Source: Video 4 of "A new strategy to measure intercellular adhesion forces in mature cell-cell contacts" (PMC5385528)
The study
The authors use fluidic force microscopy (FluidFM), a hollow AFM cantilever connected to a pressure controller, to measure the adhesion of cultured cells, either isolated or in a monolayer. They compare human umbilical artery endothelial cells (HUAECs) carrying a control Cherry lentivirus with cells overexpressing the transcription factor MSX1, which they test as an inducer of endothelial-to-mesenchymal transition.

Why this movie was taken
It belongs to the adhesion measurements on HUAECs. The video has no descriptive caption; it most likely shows MSX1-overexpressing HUAECs in a monolayer, but the treatment and clone are not labelled. Transmitted-light view, single panel, no fluorescent marker shown. The dark bar entering from the top is the cantilever (36 µm wide, 8 µm opening). In the protocol it is lowered at 5 µm/s onto a chosen cell, held for 3 s with 800 mbar suction, then raised 95 µm at 2 or 10 µm/s depending on the clone, with suction kept on. Frame interval and playback speed are not stated. Scale bar 50 µm.

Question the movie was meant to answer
How do the targeted cell and its neighbours respond when the cantilever pulls on that cell?

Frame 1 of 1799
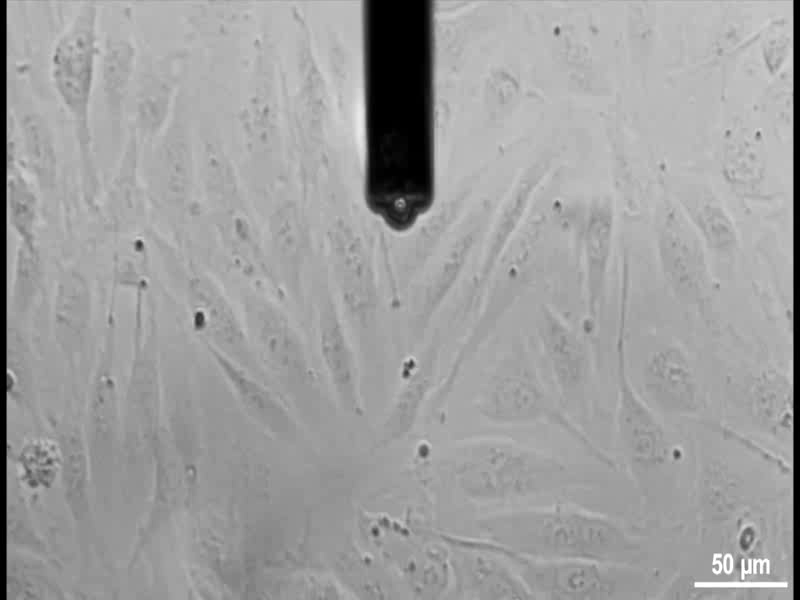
These are human umbilical artery endothelial cells, spread as a thin layer that in an artery would line the lumen and bear blood flow and wall stretch. Each cell normally holds on in two ways: integrin-based focal adhesions grip the matrix beneath it, and VE-cadherin junctions, coupled through catenins to cortical actin, bind it to its neighbours. Pulling one cell upward loads both sets of bonds, so the force reflects substrate grip plus whatever the junctions add. In endothelial-to-mesenchymal transition, cells lose VE-cadherin and cell-cell adhesion, reorganise their actin and become spindle-shaped (PMC4838799). Msx1 and Msx2 are needed for this transition in the mouse heart cushions (PMC2518925), and MSX1 is being tested here as a driver of it.

The cells here look mesenchymal rather than cobblestone: many are spindle-shaped with long tapering processes, and neighbours align in streams that fan out below the cantilever, while broader, flatter cells with visible nuclei lie among them. That fits MSX1 overexpression, but shape alone cannot prove it, and unlabelled transmitted light does not show the junctions. Almost all cells are flat and well spread, so the layer appears firmly attached; one rounded, granular cell at the edge is probably dying or detaching. The cells around the probe show no deformation, suggesting that pulling has not begun, although a single frame cannot tell whether the tip is already touching its target.

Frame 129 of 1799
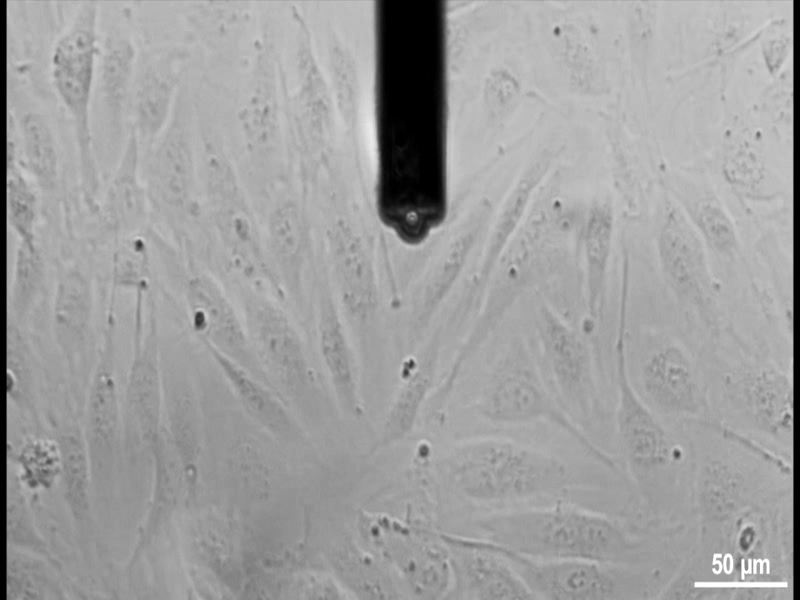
The monolayer is still mechanically at rest, and the cantilever is probably being positioned over its target. Late in the interval the probe shifts sideways and forward by about 9 µm, yet no cell follows it. The thin process just ahead of the tip keeps its length and angle, and the aligned spindle cells on either side keep their outlines. If suction had sealed the opening onto a cell, that sideways move should have sheared its membrane and cortex and dragged nearby processes. The tip is therefore most likely still free above the layer, which settles much of the doubt left by the first frame, although light, sliding contact is possible.

Elsewhere the cells neither retract nor round up, so their matrix adhesions are evidently holding against the cells' own actomyosin tension. Migration and adhesion turnover normally take many minutes, so this stillness probably reflects a short interval. It gives an unloaded baseline for judging later deformation.

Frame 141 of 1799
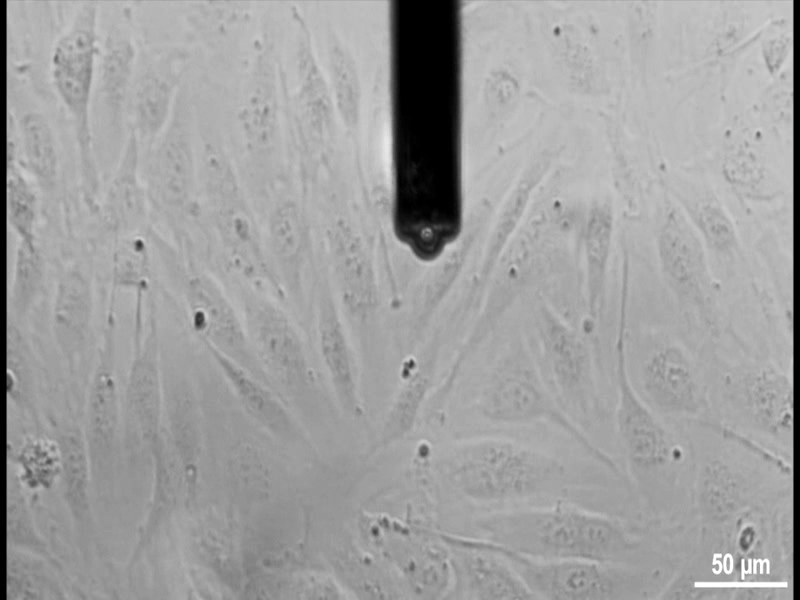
The monolayer remains unloaded while the probe travels about 12 µm further, diagonally toward a slender spindle cell whose granular body now lies partly under the tip. That cell is a plausible target, since an opening placed over the thick perinuclear region would normally seal better than one over a thin process, but the choice is a guess until the probe stops.

The cells the probe passes over do not respond. The thin process beside it keeps its straight course and its end point, and the part newly uncovered behind the tip looks intact, neither dragged nor torn. The neighbouring spindle cells also hold their outlines and spacing. This strengthens the earlier reading that no suction seal exists yet: a gripped cell should have passed shear through its cortex to its focal adhesions and any junctions. Adhesion itself is therefore still untested, and the layer's stillness says nothing yet about how strongly its cells are coupled.

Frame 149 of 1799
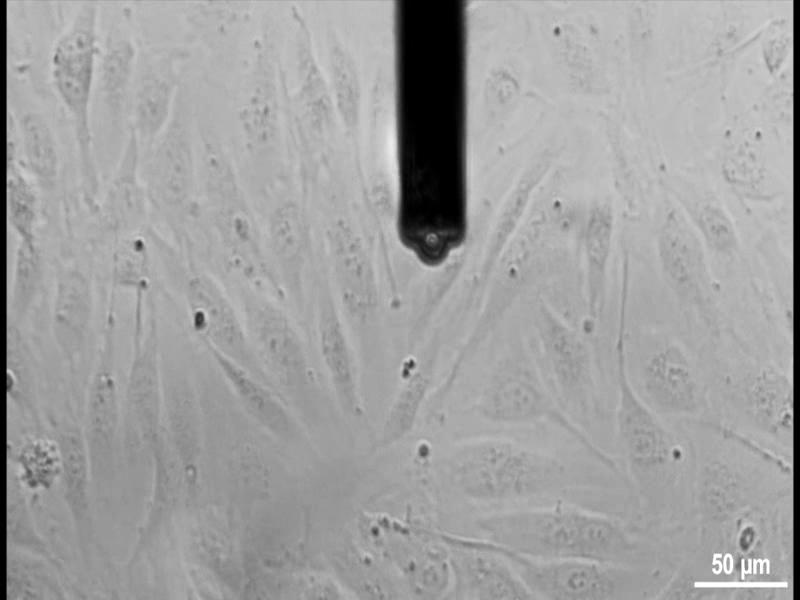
The monolayer is still unloaded, and no cell responds as the probe makes a smaller diagonal step of about 4 µm, further over the slender spindle cell. The probe holds still for the first part of the interval and then shifts, which looks like fine alignment of the opening over the cell body. That makes this cell a somewhat stronger candidate target, though still a guess.

The uncovered part of the spindle cell keeps its course and width, and the thin process beside the tip keeps its end point. A sealed cell would probably have shown some shear even at this step size, since its cortex is linked to the membrane under the opening. A few micrometres is a weaker test than the earlier moves, however, because a soft cell body could absorb part of it out of view beneath the tip. Neither matrix grip nor cell-cell coupling has been visibly tested yet.

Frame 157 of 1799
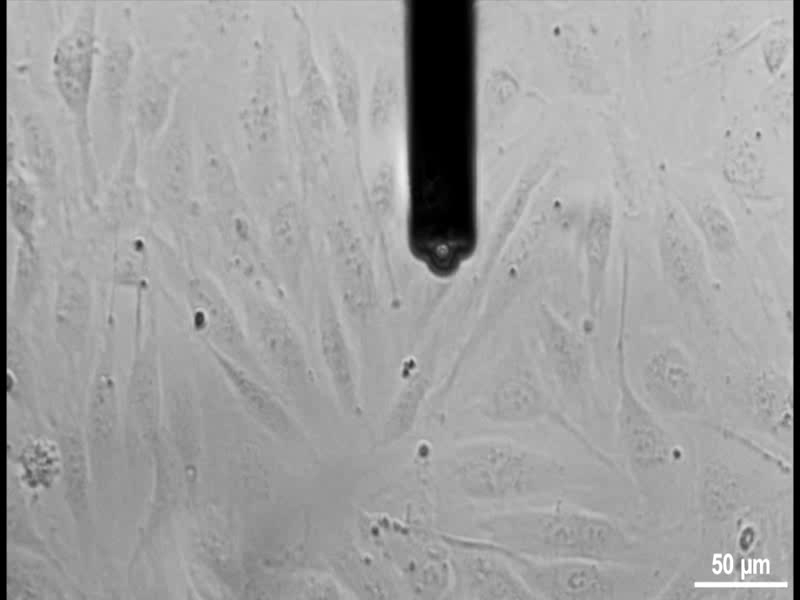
The layer is still unloaded, and the cells under and beside the probe stay put as it advances about 9 µm diagonally in short steps separated by pauses. The slender spindle process ahead of the tip is progressively covered, but its exposed part keeps its straight course. The long granular spindle cell alongside is neither pushed nor bent, and the thin process on the other side keeps its end point. A suction seal would probably have sheared a cell's cortex over this distance, so the tip most likely remains free above the layer.

The cell body emerging from behind the probe looks intact, with no blebbing or retraction that would suggest membrane damage, although brief contact could leave no visible trace. The travel carries the opening up to the near edge of the slender spindle cell's granular, perinuclear region, so it strengthens the case that this cell is being lined up as the target. Neither matrix grip nor neighbour coupling has been tested.

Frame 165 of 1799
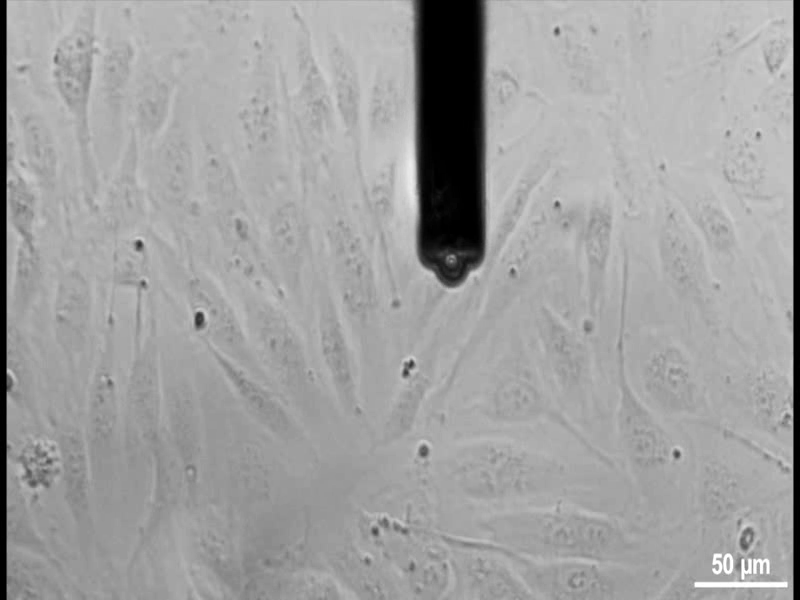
The monolayer is still unloaded: the probe moves about 7 µm further along the same diagonal and then holds still, and no cell moves with it. Its opening now lies over the granular, perinuclear part of the slender spindle cell, within about 2 µm of the middle of that region, where a thick cell body should seal best. This makes that cell the likely target. Its faint process runs out ahead of the tip toward the cell body below, and the long granular spindle cell lies close along its other side.

That neighbour's edge stays straight even as the tip closes in, the target's exposed process keeps its course, and the thin process on the other side keeps its end point. With matrix adhesions and any junctions in place, a cell held by suction would probably have shown strain in these long processes, so the tip most likely still travels just above the layer. Adhesion remains untested.

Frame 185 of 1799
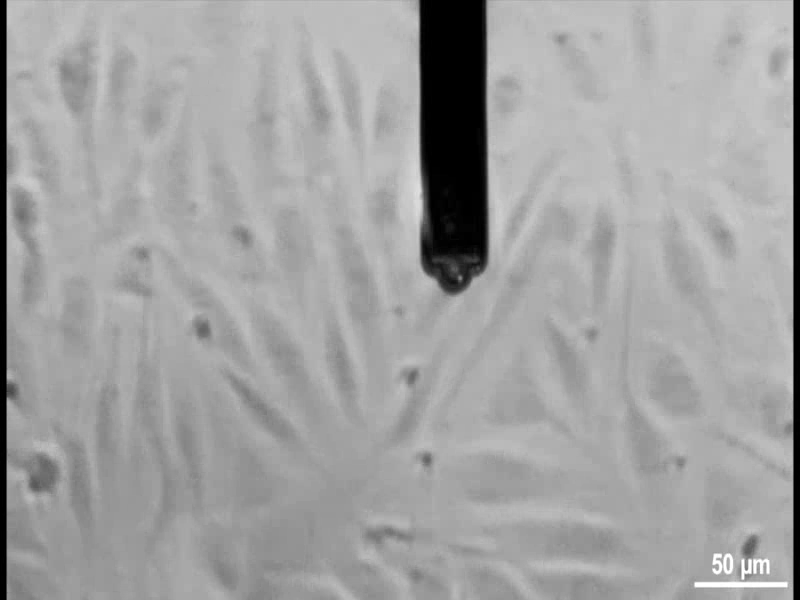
The monolayer remains unloaded, with no sign that any cell has been gripped or pulled. The probe holds over the faint spindle process for most of the interval. Then every cell in the field blurs at once while the cantilever's end sharpens, so the focus has moved from the cell layer toward the probe. The loss of granules and fine processes is therefore optical, not rounding, detachment or death: local suction would strain the target and perhaps its neighbours, not cells across the whole field. Cells and probe also shift together by about 4 µm, so they have not moved relative to each other.

The probe's end sharpening as the flat cells blur supports a gap between the tip and the layer, although the tip's lowest point could sit below the sharp part. The blurred spindle bodies keep their alignment and spacing, consistent with intact matrix attachment, but fine strain would now be hidden. Adhesion remains untested.

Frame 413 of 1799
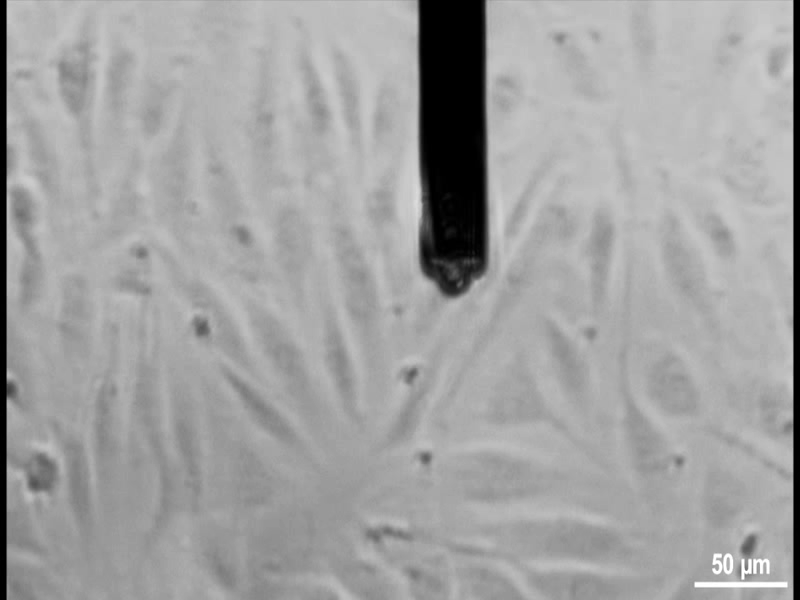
The monolayer still shows no response to pulling: over this much longer interval the spindle cells keep their alignment, spacing and end points, and the long processes beside the tip stay straight. Granules, cell edges and a nucleus in the broad cell to the right of the probe become clearer again in place, which supports the earlier reading that their loss was optical and that the cells did not round up or die.

The probe has stopped its sideways search, and after focus settles its end gains a little detail while the cells sharpen. The whole layer also slides evenly by about 2 µm past a nearly fixed probe. This slow, steady change suggests that the tip and the layer are being brought together, though slow refocusing could look similar. Sideways drag can no longer test for contact, because a vertical approach or gentle seal could indent only the cortex hidden beneath the tip. What can be said is that no strain visibly reaches the neighbours, so matrix grip and junctional coupling remain untested.

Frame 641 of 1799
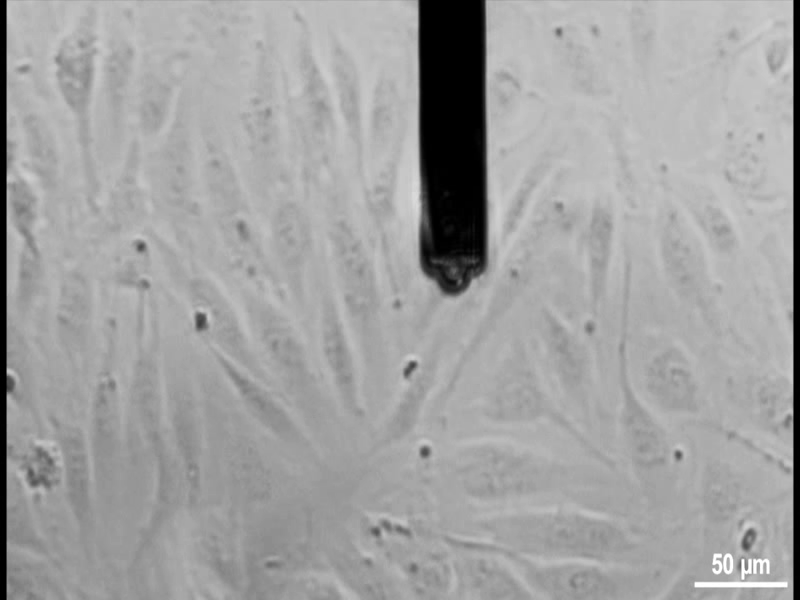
The monolayer still carries no visible load from the probe, and the spindle cells keep their spacing, alignment and end points throughout. Perinuclear granules, thin processes and, in the broad cell to the right of the probe, nuclear detail sharpen steadily across the whole field. Cells far from the tip sharpen as well, so this is the focal plane reaching the layer, not a cellular response. The cells look well spread and intact, without the blebbing or retraction expected from injury.

The probe's end keeps much of its detail as the cells sharpen, which suggests that the gap between them is narrowing and the probe is probably being lowered, though refocusing alone could contribute. The process emerging beneath the tip runs straight to the spindle body below, and the neighbouring long edge does not bend. Any contact must therefore be gentle or hidden under the tip, leaving matrix grip and junctional coupling untested. The sharper cell edges now give a better baseline for detecting strain.

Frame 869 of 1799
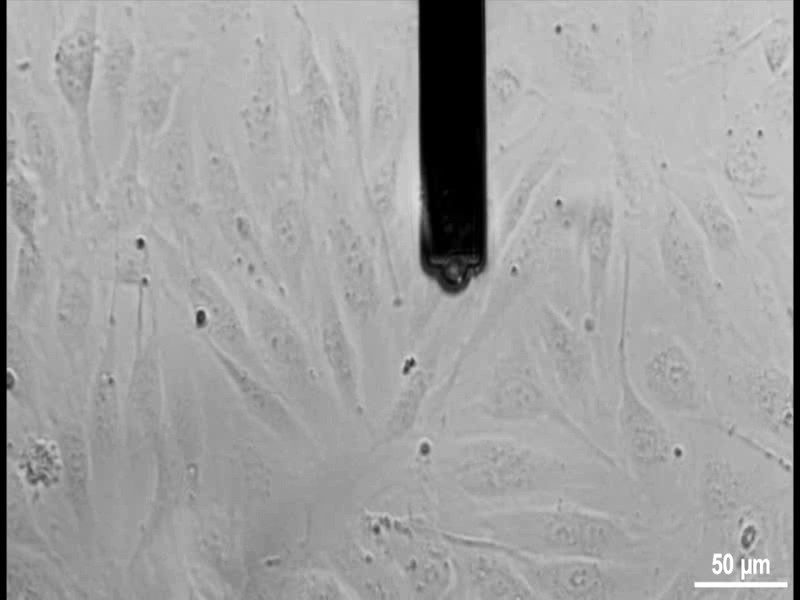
The probe has probably come down onto its target and stopped, yet the monolayer shows no mechanical response. The gradual sharpening of granules and nuclei across the whole field, and the slow slide of the cells past the probe, both end by roughly two-thirds of the way through the interval and then hold steady. A finished approach would look like this, although contact itself is hidden beneath the tip and merely halting above the cell would look the same.

The spindle cells beside and below the probe keep their end points and spacing, and the process running from under the tip stays straight. The sharper view shows intact nuclei and undisturbed granules in most cells, with no blebbing, as expected of living cells whose matrix adhesions balance their own tension. The rounded granular cell at the edge keeps its place and outline, so my suggestion that it is dying or detaching gains no support here. A small indentation under the tip would be hidden, and neither matrix grip nor cell-cell coupling has been visibly tested.

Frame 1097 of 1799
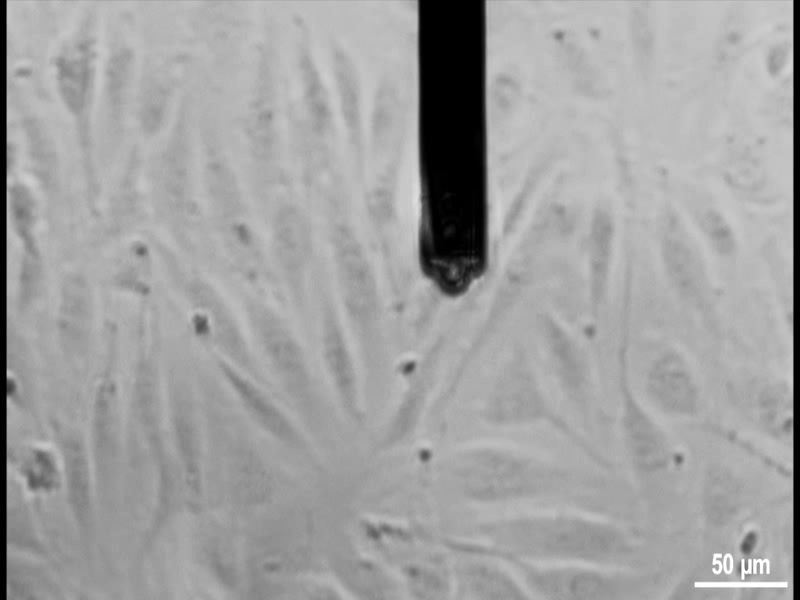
The target cell is now being pulled up, and its free edge begins to peel. The field stays crisp for somewhat over a third of the interval; then the whole layer blurs and slides while the probe stays much clearer, so tip and cells are most likely separating. Almost at once a dark fold forms between the tip and the thin process beside it, then buckles and starts to draw in toward the tip. Nothing like it appeared at the same degree of blur during the approach, and cells farther off look the same both times, so this is a real deformation. It is probably the target's lamella losing its focal adhesions from the edge inward.

Force also seems to reach a neighbour. The end of the thin process, next to that fold, creeps about 1 µm toward the target while other landmarks barely move. That suggests a mechanical link between them, which could be a junction, overlapping membrane or shared matrix. In isolated HeLa cells, vertical pulling first raises traction on the substrate before release (PMC10103301); loading of both cells here would fit. The long spindle cell on the other side and the cell below keep their positions.

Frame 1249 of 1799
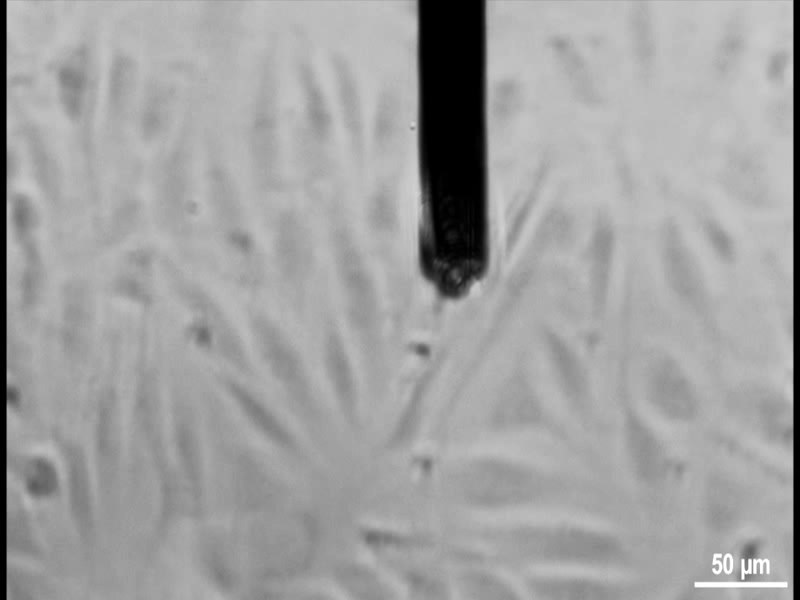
The target's hold on its surroundings is giving way on the side nearest the thin process. Early in the interval the end of that process, until now drawn toward the target, springs back by about 1 µm within roughly a dozen frames and keeps drifting away. A fast release after slow loading suggests that a link between the two cells, or between the target's edge and the matrix there, has broken. The folded lamella meanwhile sweeps some 10 µm toward the tip and gathers into a short strand, as a cell edge peeled from its adhesions would.

A dark granule ahead of the tip now moves about 12 µm toward the probe, while another granule farther away does not follow. Its slow path suggests that it rides on, or is tethered to, the target's trailing process, although suction flow could contribute.

On the other side of the gap the long spindle cell becomes darker and narrower than it was at the same blur during the approach, while distant cells match their earlier appearance. It may be retracting as the neighbour lets go, or losing an overlapping sheet of the target. Its far edge and the lower end of the spindle cell below stay in place, so their matrix adhesions are holding.

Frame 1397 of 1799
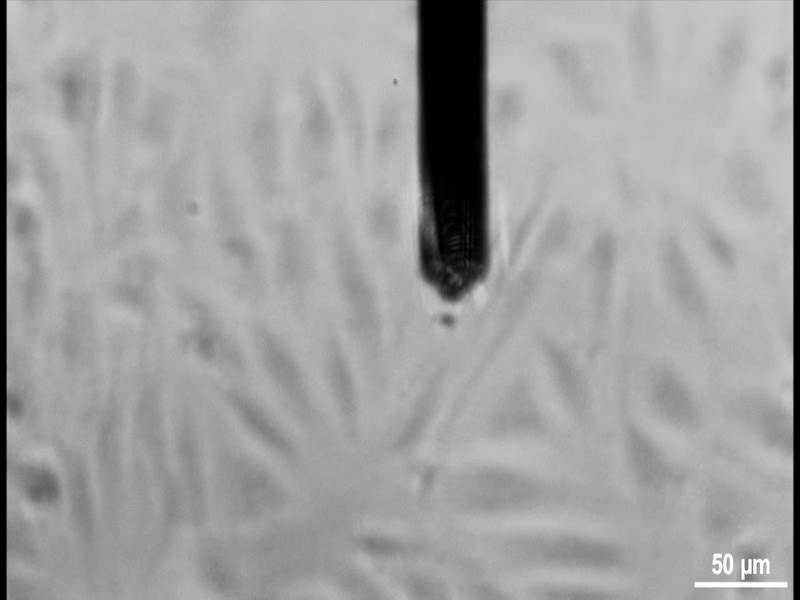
The target's trailing material is being gathered up toward the probe, which most likely continues to rise. The granule travels another 20 µm or so, ending just ahead of the tip and staying distinct while the layer blurs further. It slows as it nears the tip. A loose particle sucked into the opening should usually accelerate, so this path fits a tether or process swinging in beneath the opening better, though flow remains possible. The strand at the tip shortens over the same stretch and is lost against the probe, as a released cell process would do when its tension draws it back to the cell body.

No strand now visibly links the tip to the layer, so the part of the target ahead of the probe has probably let go of the matrix. Whether the cell body has come away too is hidden by the cantilever. The long spindle cell and the spindle cell below keep their lower ends, so their matrix adhesions hold. The deep blur now hides any small movement of the neighbours.

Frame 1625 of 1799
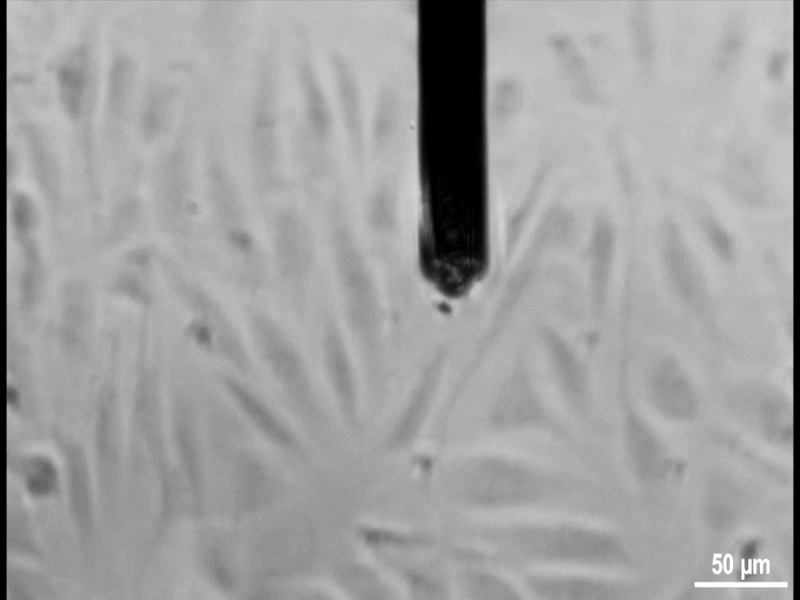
The captured material now hangs at the probe while most of the monolayer stays attached beneath it. The granule creeps the last few micrometres to the tip, then stalls there instead of disappearing into the opening, so it is probably stuck to the tip or joined to membrane and cortex already held by suction. A loose particle in free inflow would more likely be swallowed. The layer keeps sliding slowly past the probe for somewhat over half the interval, then stops, so the rise probably continues until then and is followed by a hold.

Late on, cells across the whole field sharpen and shift together with the probe, most likely a refocus toward the layer. The spindle cell ahead of the tip and the more distant cells are still spread and aligned, so the pull has not stripped the layer as a sheet. The ground under the cantilever, where the target's body lay, is still covered, and the view is too blurred to say whether a gap has opened. Whole-cell removal and loss of only part of the cell both remain possible.

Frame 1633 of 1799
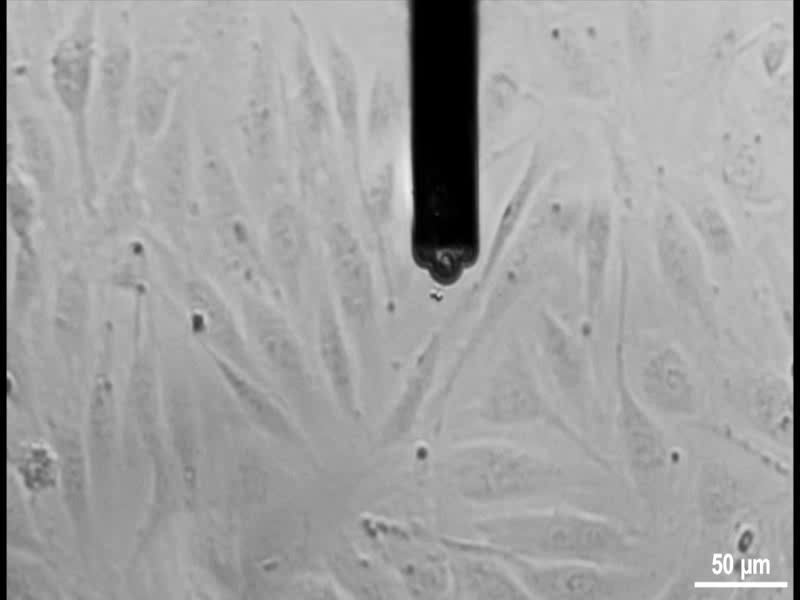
The pull has left a visible gap where the target's process ran, and the layer around it remains attached. As the focus drops quickly onto the cells, nuclei, granules and tapering processes sharpen across the field. The faint, streaked process that lay ahead of the tip before the pull is gone, and the ground there is smooth. The target's granular body cannot be judged yet, because the cantilever still covers most of its place.

The long spindle cell beside the gap has changed since before the pull: its edge facing the gap is sharp and dark, while its far edge lies where it did. The thin process on the other side is still attached, but its end now sits about 2 µm farther from the gap, as if it had recoiled when a link to the target gave way.

The granule resolves into a small refractile cluster. It moves with the probe when the probe steps about 4 µm sideways over the cells, so it hangs from the tip, perhaps by an unseen membrane strand. The rounded bulge at the tip matches the probe's own outline from before the pull, so it is not a captured cell.

